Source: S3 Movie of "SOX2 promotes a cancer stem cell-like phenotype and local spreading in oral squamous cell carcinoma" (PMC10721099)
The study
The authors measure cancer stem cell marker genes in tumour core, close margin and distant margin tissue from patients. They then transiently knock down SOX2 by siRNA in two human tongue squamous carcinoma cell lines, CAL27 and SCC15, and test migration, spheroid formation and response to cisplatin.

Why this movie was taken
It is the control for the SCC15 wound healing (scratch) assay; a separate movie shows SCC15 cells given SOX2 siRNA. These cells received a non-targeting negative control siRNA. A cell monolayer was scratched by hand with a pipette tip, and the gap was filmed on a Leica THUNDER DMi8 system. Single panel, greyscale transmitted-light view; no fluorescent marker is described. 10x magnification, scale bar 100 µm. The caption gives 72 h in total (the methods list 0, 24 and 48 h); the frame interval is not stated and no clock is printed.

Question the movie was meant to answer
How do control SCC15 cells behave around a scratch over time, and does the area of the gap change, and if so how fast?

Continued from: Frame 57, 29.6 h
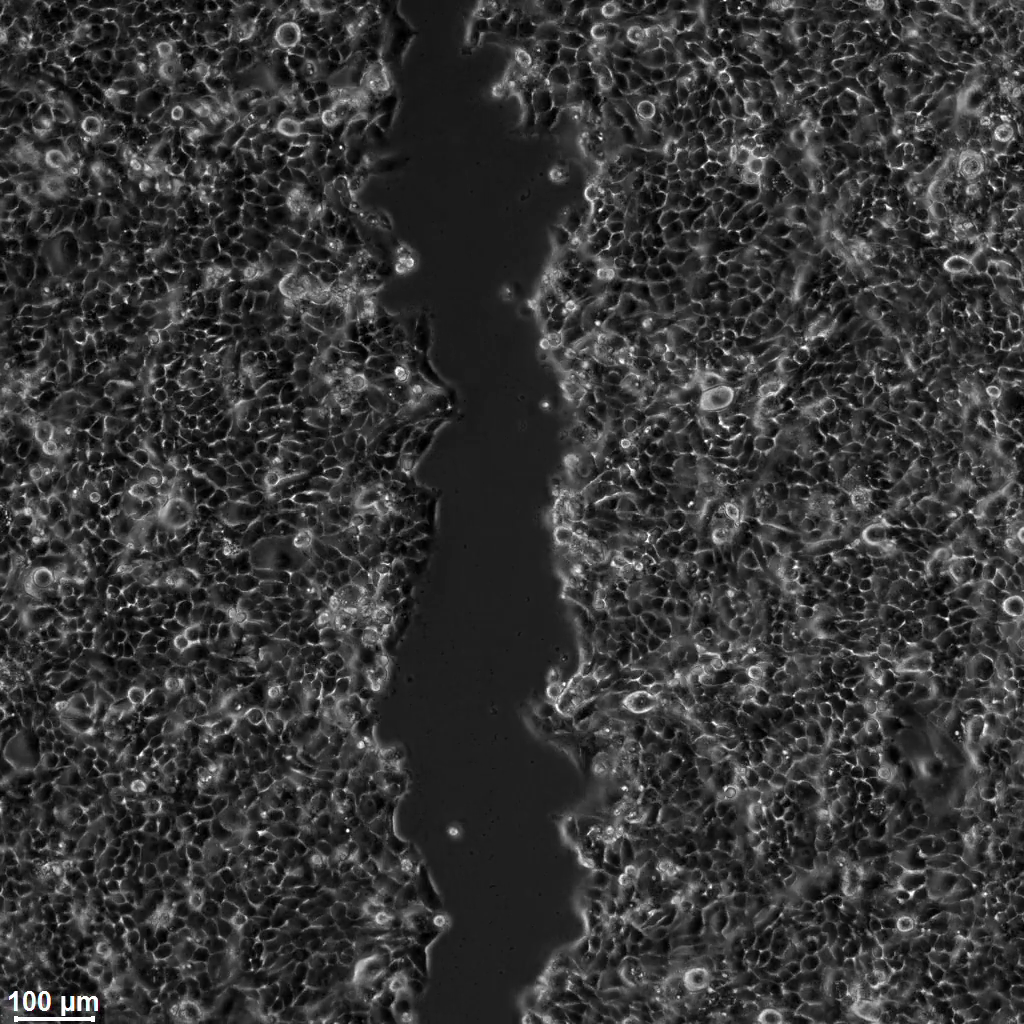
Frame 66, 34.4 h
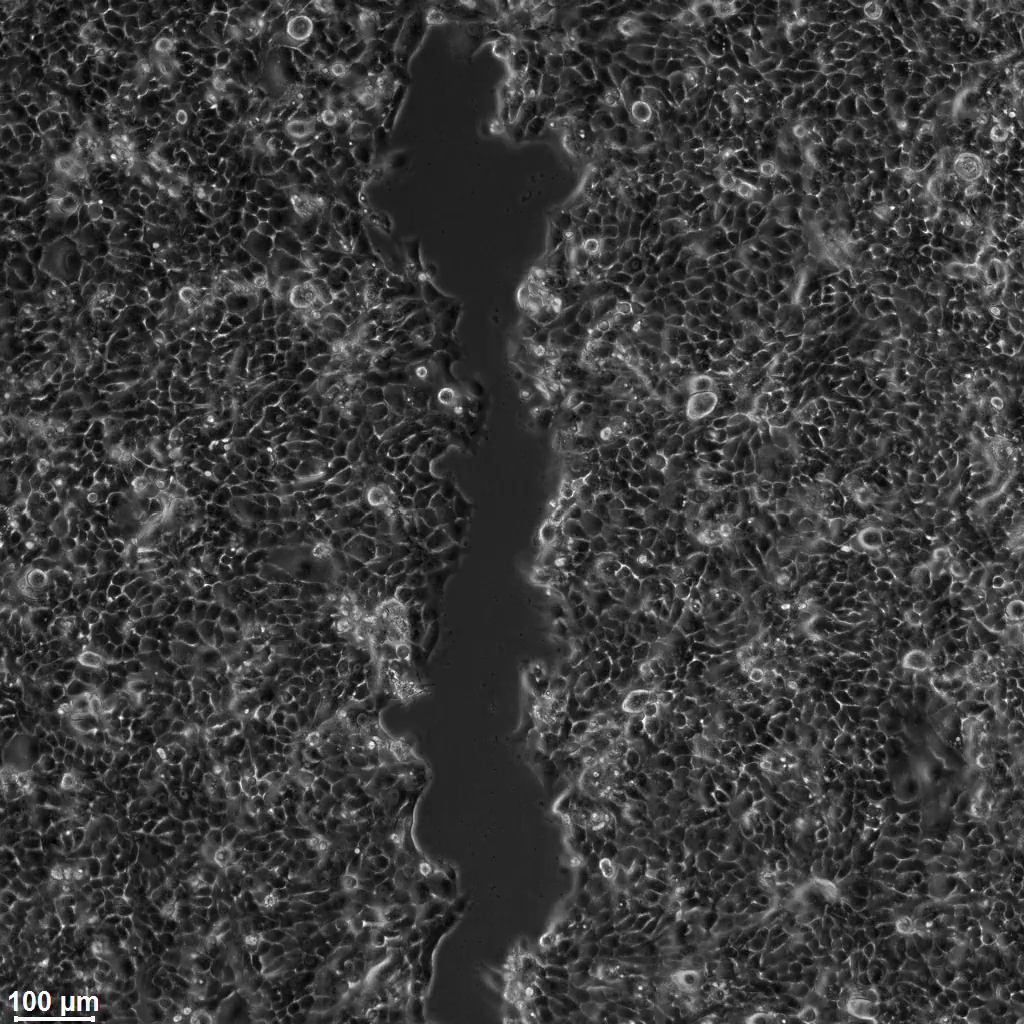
The SCC15 fronts make their first contact: at the upper end of the visible wound, a gap of roughly 90 µm is bridged by about 34 h. Elsewhere the mean gap falls from about 170 to 115–120 µm, roughly 11 µm/h, close to the pace of the preceding hours.

The left front now leads, gaining about 35–40 µm along its middle against 20–25 µm opposite. A flat, dark patch roughly 190 µm behind it moves about 30 µm forward, so followers are recruited on this side too.

The right-hand group with the broad lamella stalls, its bright oval follower stationary, while the notch below fills by about 50 µm. Between about 32 and 33.5 h several flat cells just behind that lamella round up into a cluster of small round cells, probably by mitosis, and flatten again by 34.4 h. Rounding cells give up traction, so this could add to the stall. Leadership looks transient, with junction-coupled neighbours catching up. Division continues elsewhere in both sheets.

Some bays resist: the widest, below the new bridge, stays near 250 µm. A left-hand pocket also persists beside a clump of rounded cells that turns granular, possibly dying. Where the fronts meet, new junctions probably suppress protrusion, though neither is visible.

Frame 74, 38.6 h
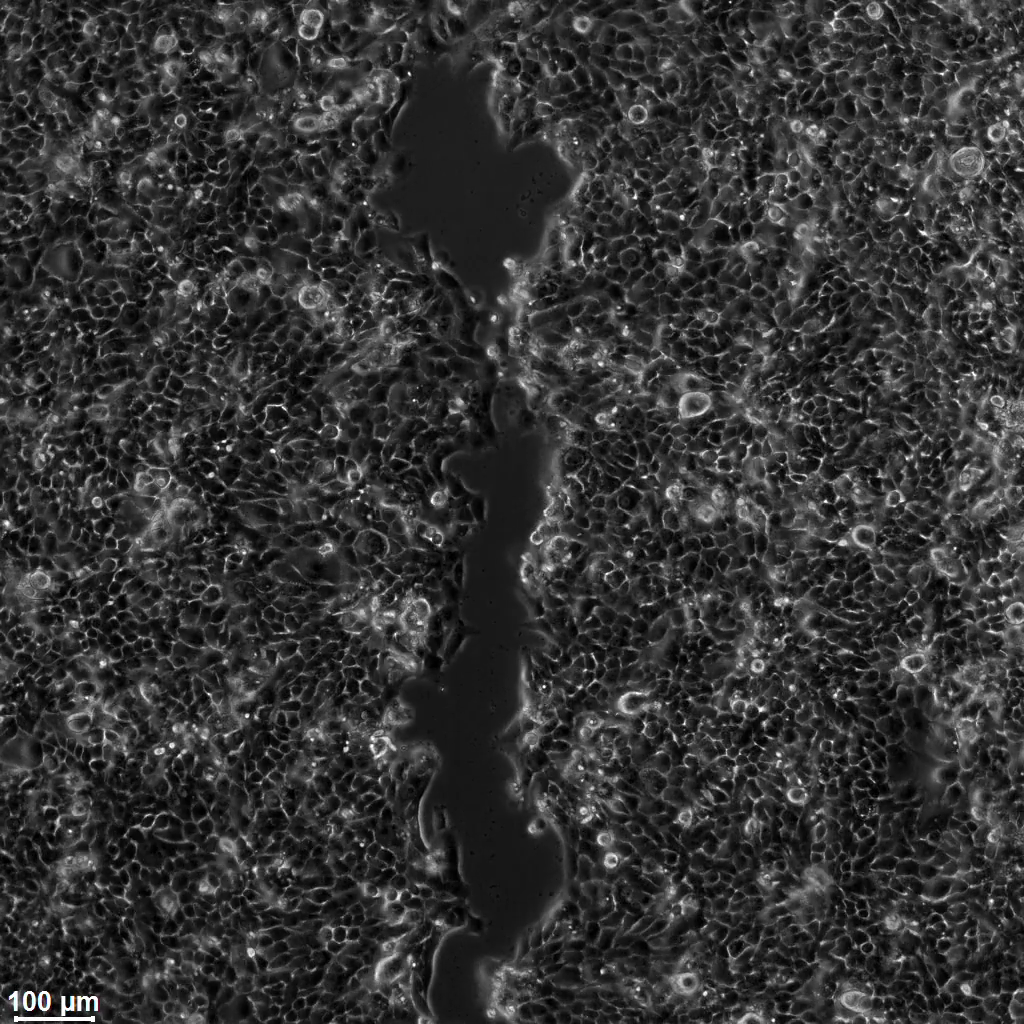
The SCC15 fronts now seal the wound by local contact as well as broad advance. The narrow neck below the wide upper bay, about 50–60 µm across at 34.4 h, is bridged along roughly 100 µm. A thin, smooth-edged flap from the left front crosses most of it by about 37 h, probably a lamella, and meets piled-up cells opposite. The first bridge also extends about 45 µm down the wound, like a zipper: cells beside a contact have the shortest distance to cross, and new junctions probably hold what is gained.

Excluding sealed stretches, closure remains uneven; overall, mean gap falls from about 120 to 85–90 µm, or 7–9 µm/h. Lower down, both fronts gain up to 45 µm. The upper bay, now nearly isolated, narrows only about 20 µm at its widest.

The granular clump on the left thins but persists: its ragged fringe over the pocket clears and large rounded bodies come and go there, consistent with dying or shedding cells. The pocket beside it only partly fills. Small round bodies at the neck are probably shed cells caught between the fronts.

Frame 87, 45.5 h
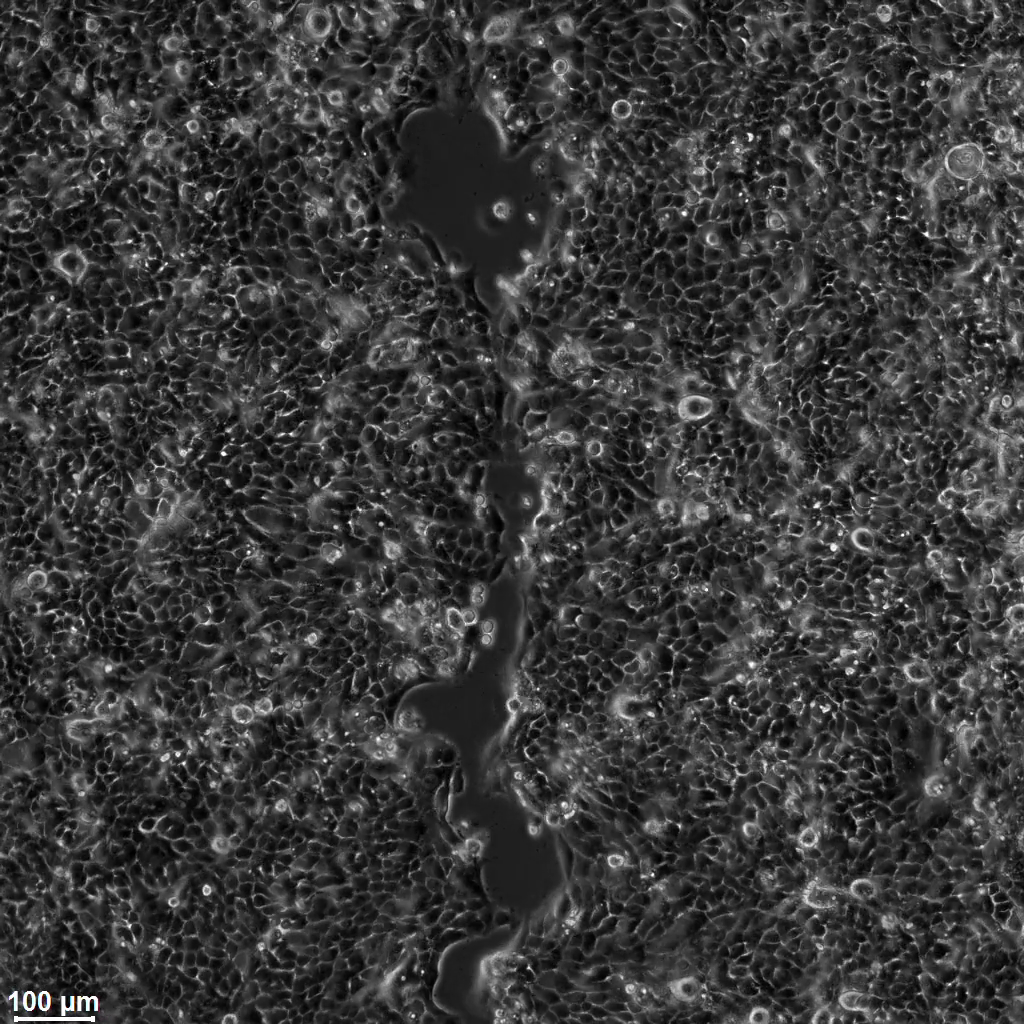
The SCC15 sheet is now breaking its wound into separate islands of bare substrate. Between about 44.5 and 45.5 h the fronts touch at mid-wound, where roughly 75 µm was open at 38.6 h. The left front made most of that crossing, about 50 µm, while the right barely moved. It also fills its adjoining notch, and the lower stretch narrows to a near or complete contact.

Older seams lengthen by about 40–50 µm, supporting zippering from contact points. Their strips stay flat and dim, probably thinly spread cells or lamellae that have not yet packed in.

Mean gap falls from about 90 to 50–60 µm, only about 5 µm/h, but sealed stretches no longer contribute, so this need not mean weaker motility. The upper bay narrows from about 240 to 200 µm and rounds up, consistent with tension along its edge. The left-hand pocket and the lower right margin hardly move.

Front cells also divide without leaving the edge. Beside the granular clump, flat cells lining the left front round up at 45.0 h and stand as pairs of small round cells by 45.5 h, the mark of mitosis. Similar pairs appear in the seams. In the upper bay, by contrast, round cells lie unspread on bare substrate, probably shed.

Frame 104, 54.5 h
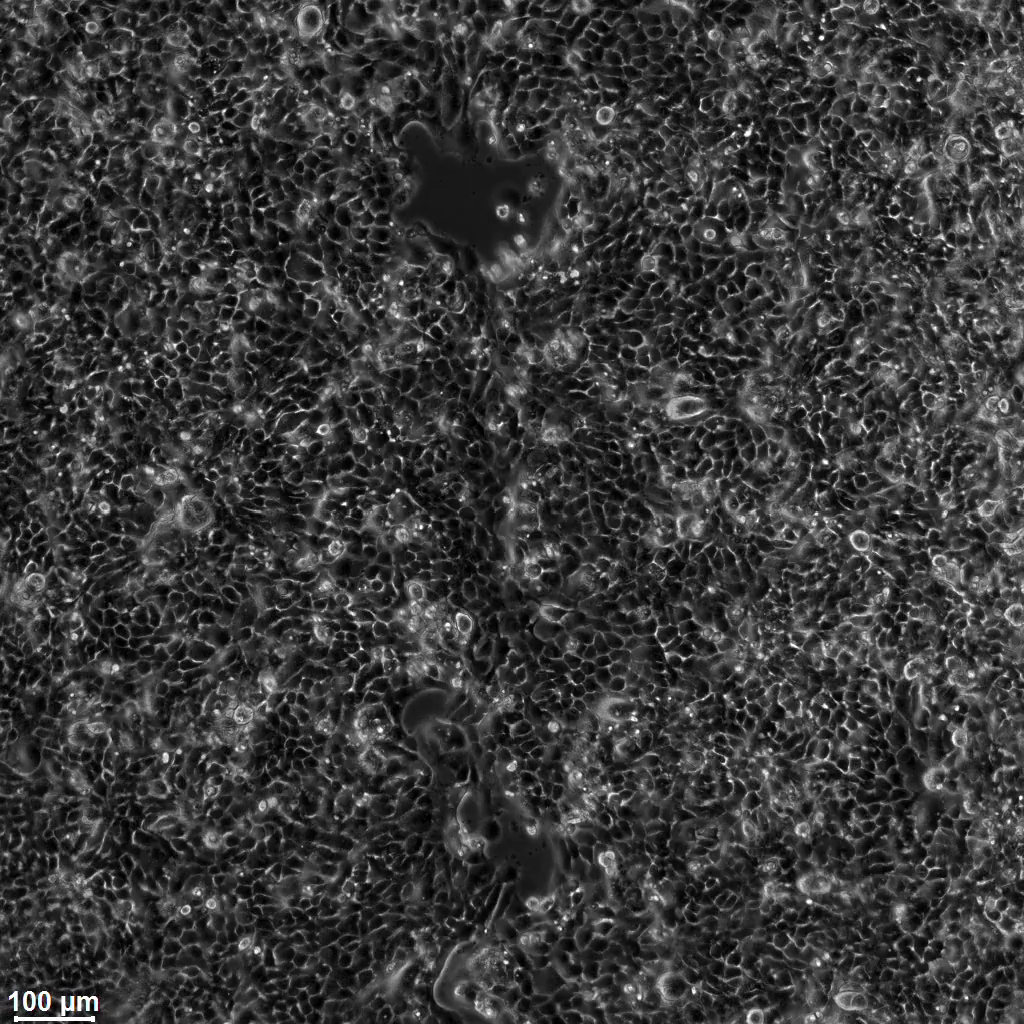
The SCC15 sheet has turned most of the remaining wound into continuous epithelium: mean gap falls from about 55 to roughly 20 µm, near 4 µm/h, again limited by how little open edge remains. The small mid-wound island closes by about 53 h, mainly from the left while the bright right margin barely moves. Below it, the paired round cells at the left front respread within about an hour as slender dark edge cells, which cross the narrowing strip by about 50 h; small polygons then fill it. More round pairs appear beside the seam meanwhile, so division as well as inward movement packs cells into the thin seams, probably as junctions mature.

The upper bay shrinks mostly along the wound axis, from about 205 to 165 µm, as slender cells push in from the seam above, while its width stays near 200 µm. Its outline becomes more jagged, which weakens my earlier inference that edge tension was rounding it up. The isolated left-hand pocket and lower island shrink, and cells partly cover the lowest pocket. Round cells in the bay remain unspread.

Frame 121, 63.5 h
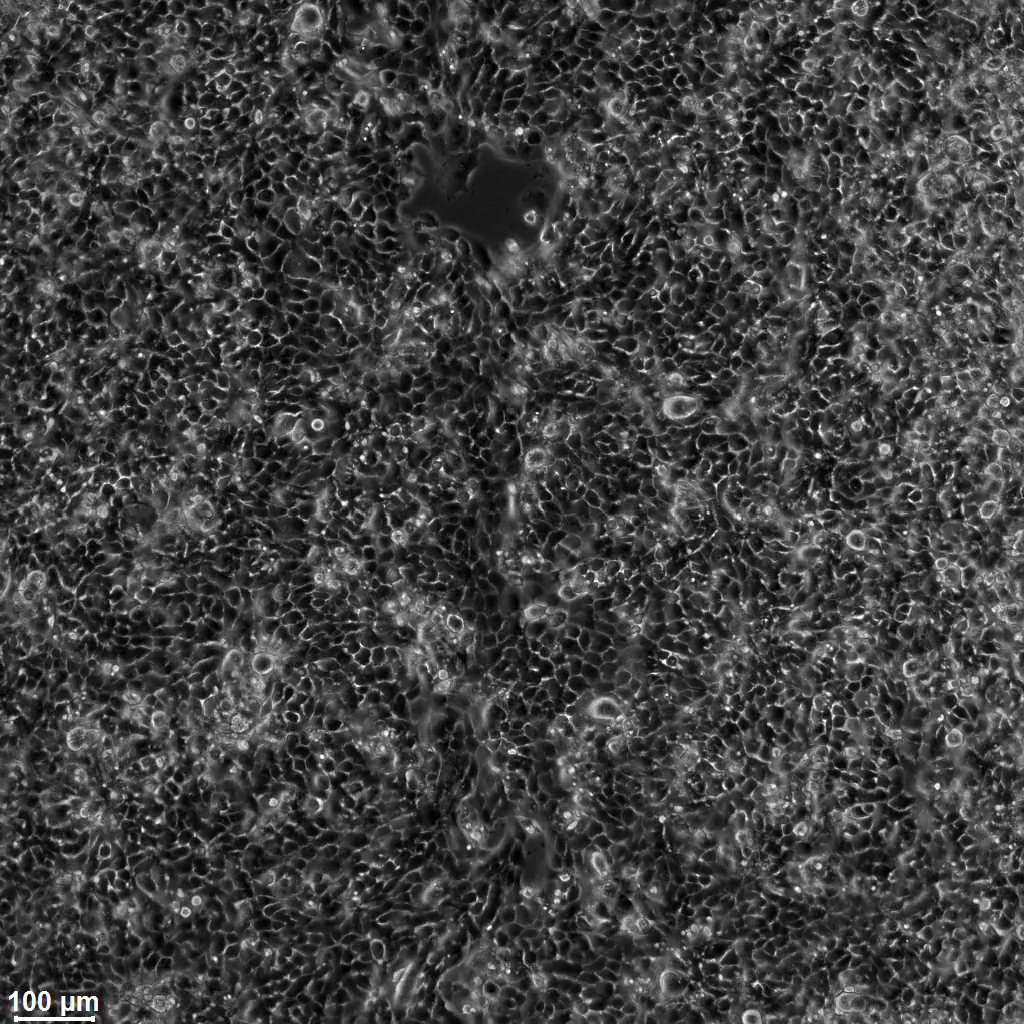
The SCC15 sheet is finishing most of its small openings and now also invading the stubborn upper bay. The left-hand pocket shrinks gradually and is largely covered by 63.5 h, its floor replaced by flat, dim cells or lamellae. Cells also cover most of the lowest pocket. The lower island narrows to a crescent roughly 40 µm wide mainly by about 59 h, with elongated cells pointing into it from the lower left, then changes slowly, its right margin nearly fixed.

In the upper bay, a cell group pushes down from the upper-left edge, cutting the opening into lobes. Its length falls from about 165 to 130–135 µm, but its width only to about 190 µm. Such uneven entry favours local protrusive crawling over uniform purse-string contraction, though actin is unlabelled.

Mean gap falls from 20–25 to roughly 10–12 µm, little over 1 µm/h, again because so little free edge remains. Most round cells in the bay disappear; the one remaining shifts without spreading, so it is probably loosely attached.

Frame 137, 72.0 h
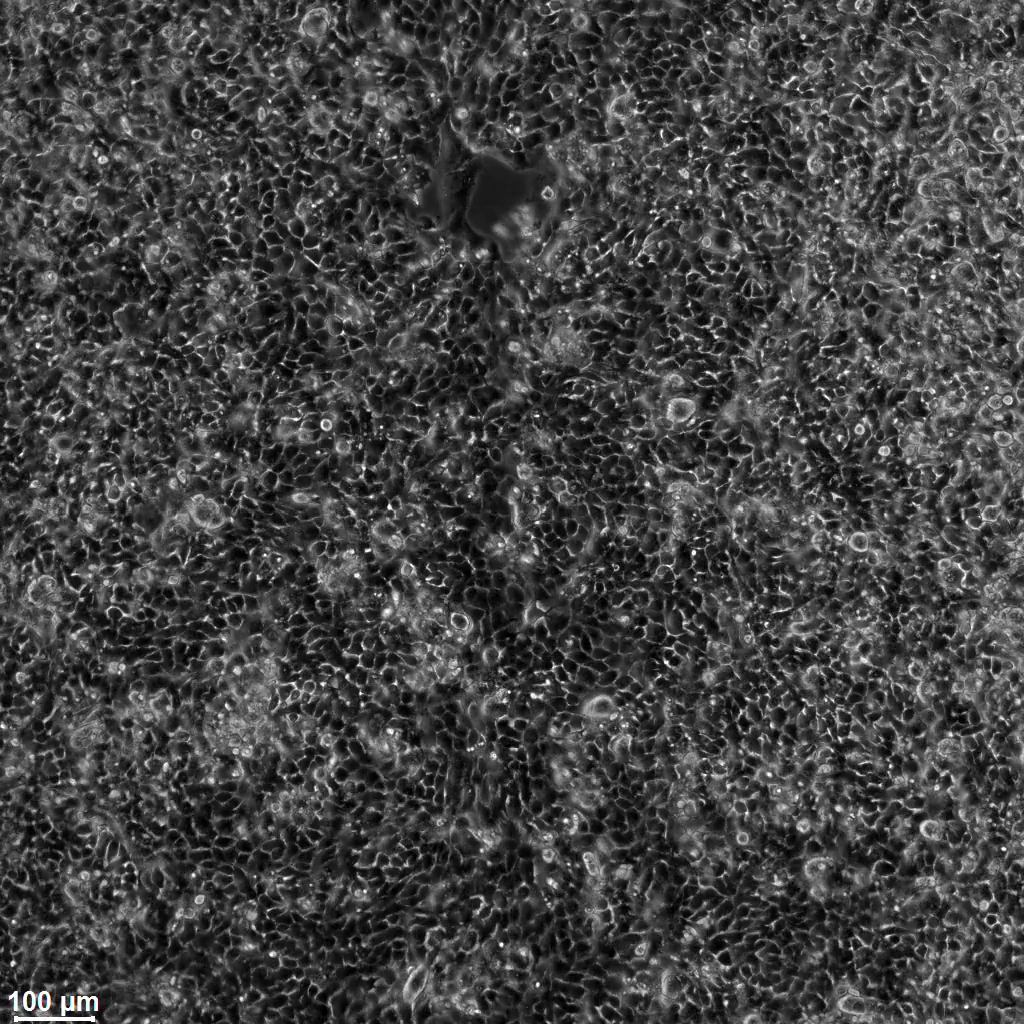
The SCC15 sheet has almost restored a continuous epithelium, with the upper bay as its last clear opening. The lower island fills, mostly by about 68 h, and small polygonal cells now cover its site and the left-hand pocket. The mid-wound seam also blends more with its neighbours, so thinly covered areas are probably packing in as junctions mature; a few cells near the seam still round up and split in two, so division goes on as the sheet closes.

In the upper bay, the invading cell group reaches the lower edge by about 66 h, splitting the opening. The left lobe becomes dim and partly covered, probably by thin lamellae, while the main lobe, roughly 90–110 µm across, then shrinks little. This supports local crawling and bridging. Its round cell wanders without spreading, consistent with loose attachment.

Overall, these control cells halve the wound by about 24 h, advancing collectively at roughly 8–13 µm/h for much of the first 35 h, and close about 98–99% by 72 h. The later slowing largely reflects lost free edge. SOX2's contribution requires the knockdown comparison.

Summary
SCC15 cells close the scratch as a junction-coupled epithelial sheet that divides as it moves. Both fronts stay continuous, no cells leave singly, and followers move less the farther they lie behind the margin, though motion reaches at least 400 µm back. The gap starts near 470 µm with ragged, piled-up edges. It narrows fastest, near 19 µm/h, in the first two hours, probably partly through edge-cell respreading. Collective advance then runs at about 8–13 µm/h to about 34 h, without a real pause. From about 19 h, small groups push ahead while concave arcs lag, and a broad lamella candidate appears at 29.6 h. The fronts first meet at about 34 h. Contacts then spread along the seam like a zipper, leaving separate islands by 45.5 h. Most islands close by 68 h, and small polygonal cells pack into the seams. At 72 h one opening of roughly 100 µm remains. Throughout, flat cells round up, become pairs of small round cells within about half an hour and flatten again. These divisions occur deep in the sheet and at the front, where daughters at about 45.5 h respread as new edge cells. Protrusive crawling explains the uneven entry best, but actin was not labelled.

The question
The movie answers clearly for this field: control SCC15 cells reduce gap area almost completely. Closure is about 12% at 3.7 h, 53% at 25 h, 65% at 29.6 h, 90% at 45.5 h and 98–99% at 72 h. Mean width falls at 8–13 µm/h until about 34 h, after a faster start, then more slowly, largely because sealed stretches no longer contribute. The frames at 0, 29.6, 45.5 and 72 h show this best. Rates are only as good as the inferred times, since no clock is printed. The knockdown movie, also captioned 72 h, has only 106 frames against 137 here, so its interval or duration must be confirmed before rates are compared. Migration and proliferation both contribute, and their shares are not separated. One control field cannot show reproducibility or SOX2's role; that needs replicates and the knockdown movie.

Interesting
1. The covered area grows roughly 1.6-fold, yet cells remain small and packed, and the field edges feed in only tens of micrometres of sheet. Directly visible divisions must supply many of the new cells; their share of closure is unknown. High confidence that division contributes, low on how much. Test with nuclear tracking, EdU and mitomycin C.

2. Leadership alternates between fronts and among local groups, and the 29.6 h leading group stalls by 34.4 h, as cells just behind it round up, probably to divide. Leader state may be transient and set by local geometry, tension or the cell cycle. The switching is clear, its cause uncertain. Test with a Rac activity reporter, FUCCI, traction microscopy and leader ablation.

3. The upper bay outlasts narrower stretches and closes through uneven cell entry, perhaps because it was wide, its substrate was damaged, or its edge was under tension. Elsewhere, epithelial cells favour lamellipodial crawling at convex edges and purse strings at concave ones (PMC12527913), which could slow its concave margins. Slow closure is clear, mechanism low confidence. Test with LifeAct imaging, Arp2/3 or myosin inhibition, and barrier-made gaps of matched shape.

